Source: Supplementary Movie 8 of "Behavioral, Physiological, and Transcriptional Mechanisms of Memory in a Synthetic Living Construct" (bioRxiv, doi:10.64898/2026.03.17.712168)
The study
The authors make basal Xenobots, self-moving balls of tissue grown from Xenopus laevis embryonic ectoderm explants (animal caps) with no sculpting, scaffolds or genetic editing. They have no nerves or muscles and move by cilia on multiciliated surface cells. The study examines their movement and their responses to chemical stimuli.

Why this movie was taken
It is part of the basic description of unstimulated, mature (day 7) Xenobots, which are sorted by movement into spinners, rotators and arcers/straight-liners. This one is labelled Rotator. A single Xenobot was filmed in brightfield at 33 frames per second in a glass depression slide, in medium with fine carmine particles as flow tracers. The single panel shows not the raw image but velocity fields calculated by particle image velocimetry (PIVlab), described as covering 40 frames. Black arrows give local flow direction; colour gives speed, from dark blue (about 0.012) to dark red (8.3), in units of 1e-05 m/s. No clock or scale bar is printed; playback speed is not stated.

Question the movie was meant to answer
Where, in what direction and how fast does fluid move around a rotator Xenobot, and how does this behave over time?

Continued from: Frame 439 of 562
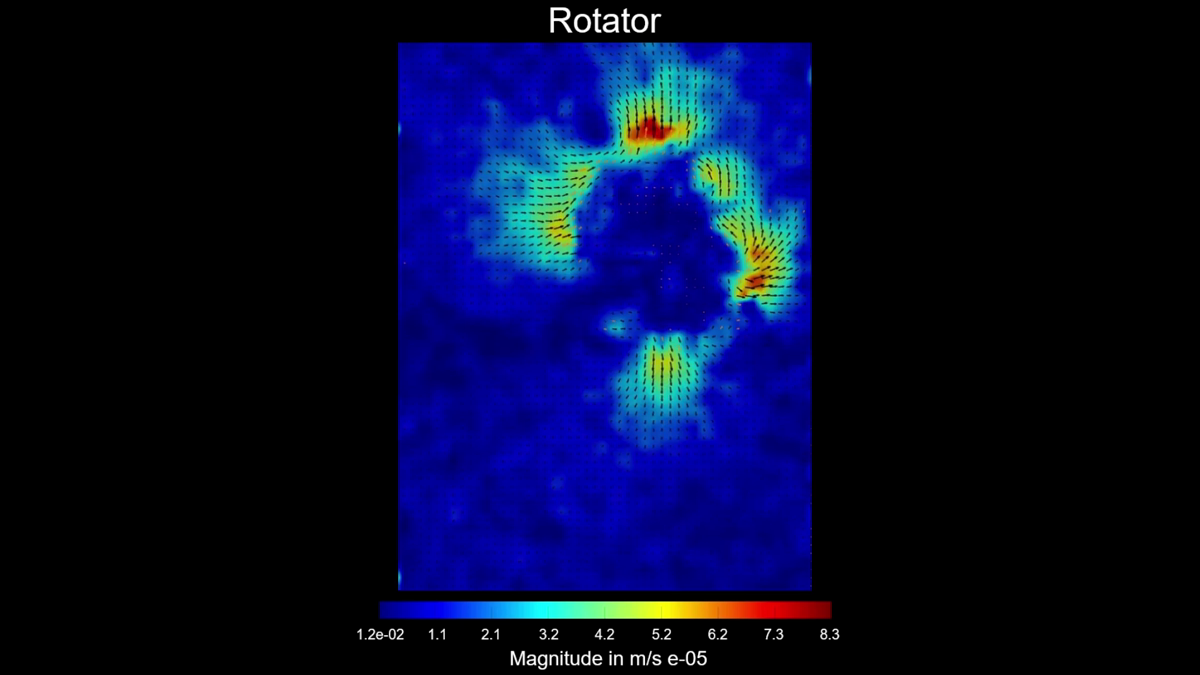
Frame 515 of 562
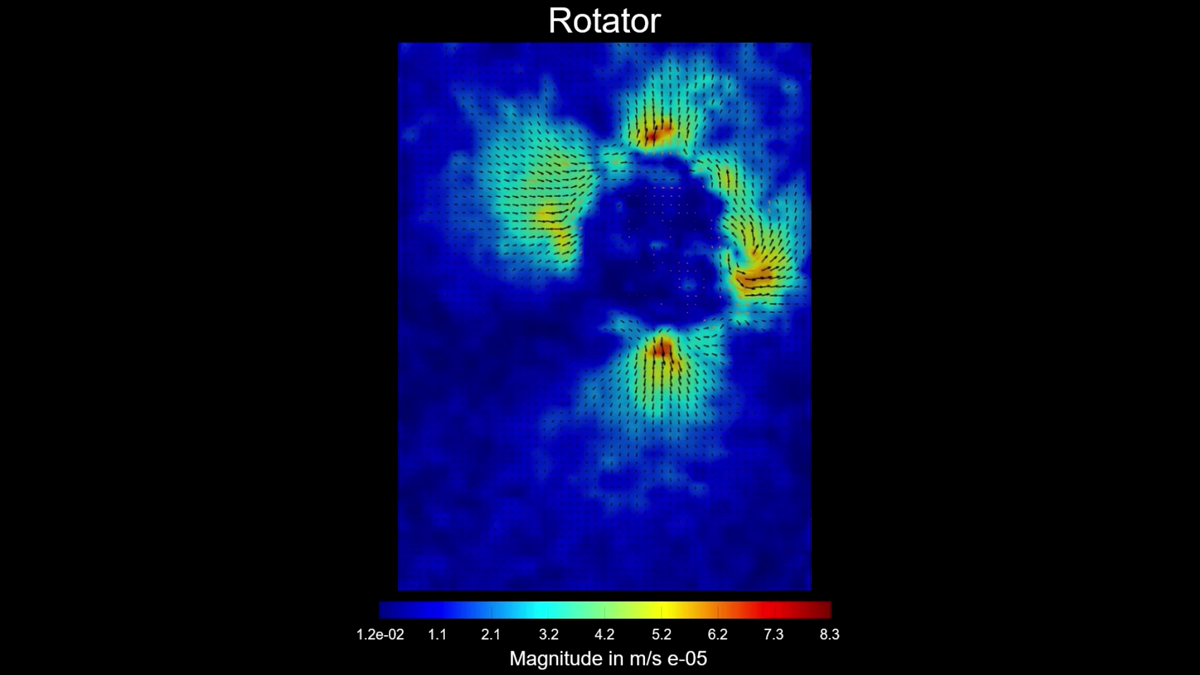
The Xenobot's lower outflow strengthens close to the body while its upper and right ciliated sectors keep working in place. Across five new flow estimates the left stream widens, shrinks and widens again. The lower outflow varies around 55–70 µm/s, then jumps to about 75–80 close to the body as its fan reaches farther. Distant water rises briefly during the first two estimates, when the medium again shifts downward by 4–5 µm/s, so the broad left stream and lower fan there are partly inflated. The last rise comes with a weaker shift, and its peak gains more than that shift could add, so it is mainly local.

The upper outflow stays near 75–80, while the right flank falls to about 65 after a partial recovery, so these outflows do not rise and fall together. Water leaves on the upper, right and lower sides and arrives mainly on the left, so in this plane one broad, slower intake faces three jets; the remainder probably enters from above or below. Left-flank cilia could still drive part of the intake, and uneven carmine could affect the peaks.

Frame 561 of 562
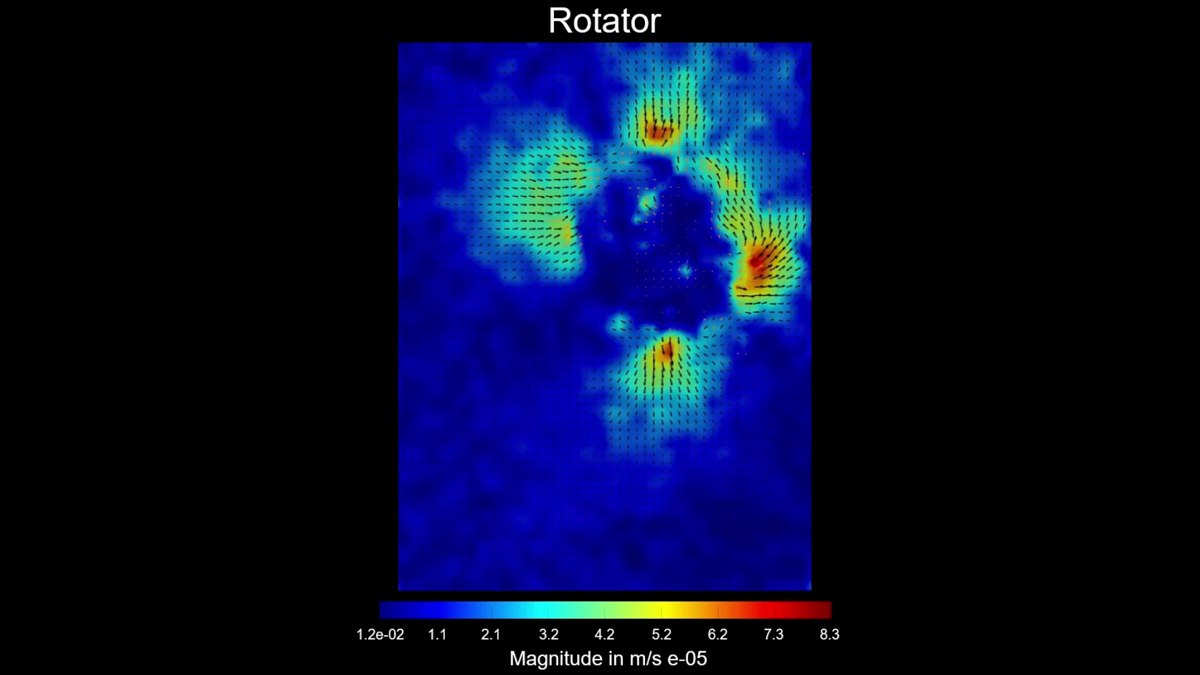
The Xenobot ends the movie having turned slightly, carrying its ciliated sectors with it. Since the first frame the whole flow pattern has rotated clockwise by about 5° and drifted right by about 3% of the body's width, while the sectors keep their order around the surface. This is what pumps fixed to a rotating body should do. If the 40 source frames are consecutive they span about 1.2 s, so the turn would be about 4° per second, slow enough to escape the eye between estimates.

Over three new estimates, the upper and right flank flows first climb above 80 µm/s across wider cores while the lower outflow drops from about 75–80 to 55. The lower outflow then recovers to about 70 as the right flank eases to about 70. Both swings largely follow an upward and then a downward shift of the medium. Finally the right flank regains about 80 while the lower fan shrinks again.

Water streaming up the right side and rightward along the underside would push the body clockwise in return, in keeping with the turn, while flow up the left shoulder opposes it. The rightward drift is harder to explain, since the left inflow and right jet both push water rightward and should push the body left; cilia above or below this plane may drive it.

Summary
Multiciliated cells in the Xenobot's ectodermal skin push water with many motile cilia. The movie shows their combined flow, not the cells. From frame 1, fast water is confined to separate sectors that keep their order around the body to frame 561. Upper, right-flank and lower water leaves the body, often at 65–80 µm/s in the first two and usually 50–70 in the lower one. A broader left stream, near 50–60, approaches it. The whole pattern turns clockwise by about 5° and drifts right by about 3% of a body width, too slowly to see between flow estimates.

Sector speeds flicker, but part of this is not ciliary. One small displacement shared by near and far water, usually a few µm/s, explains about a third of the variation and much of the trade between upward and downward flow at frames 107, 155, 199–215, 319 and 529–545. Its largest case is the distant rise by 427, quiet again by 439. The medium probably sloshed: in the companion brightfield film, tracers and body moved together while debris on the glass did not. Remaining changes are local, such as the upper right flank at 273 and 305, the lower left corner by 361, and the upper–lower trade by 379. Beat phase or uneven carmine could explain them.

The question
The movie answers this largely. Where and how fast are fairly clear: frames 1, 155, 245, 361 and 561 show persistent near-surface streams, peaking around 80 µm/s, with fans reaching about a body radius or more and most distant water below 10. Direction is clear: outflow above, right and below, inflow at the left, and streams along the surface at the upper right flank and lower left corner. Over time, the sectors persist and turn slowly with the body while strengths fluctuate; the upper peak tends to strengthen and the right-flank peak to weaken. The cause of rotation is only suggested. Flow up the right side and rightward along the underside would push the body clockwise, as it turns, but flow above and below the plane is missing and values inside the outline do not measure tissue motion.

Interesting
First, three outflows face one main in-plane inflow, so much of the replacement water probably comes from above or below. The body also drifts right although the left and right streams should push it left, so cilia outside this plane may dominate its drift. Confidence is fairly high for the flow pattern, low for the cause. Three-dimensional particle tracking with longer body tracking could measure net force and torque, and show whether contact with the glass matters.

Second, after the shared shift is removed, upper and lower flows still oppose each other, but less strongly, so some local variation remains. I am unsure that ciliary drive changes. Filming cilia and dense, uniform tracers at several hundred frames per second, with glass-fixed and distant reference particles, would separate beat phase, sampling error and movement of the medium.

Third, the upper right flank (frames 139, 183, 273, 305) and lower left corner (361) may hold their own multiciliated groups, since their flow can change against both its neighbours and the shared shift. Confidence is moderate for the first, lower for the second. Staining the same Xenobot for acetylated tubulin and basal-body orientation, then registering it to the flow map, would test this.

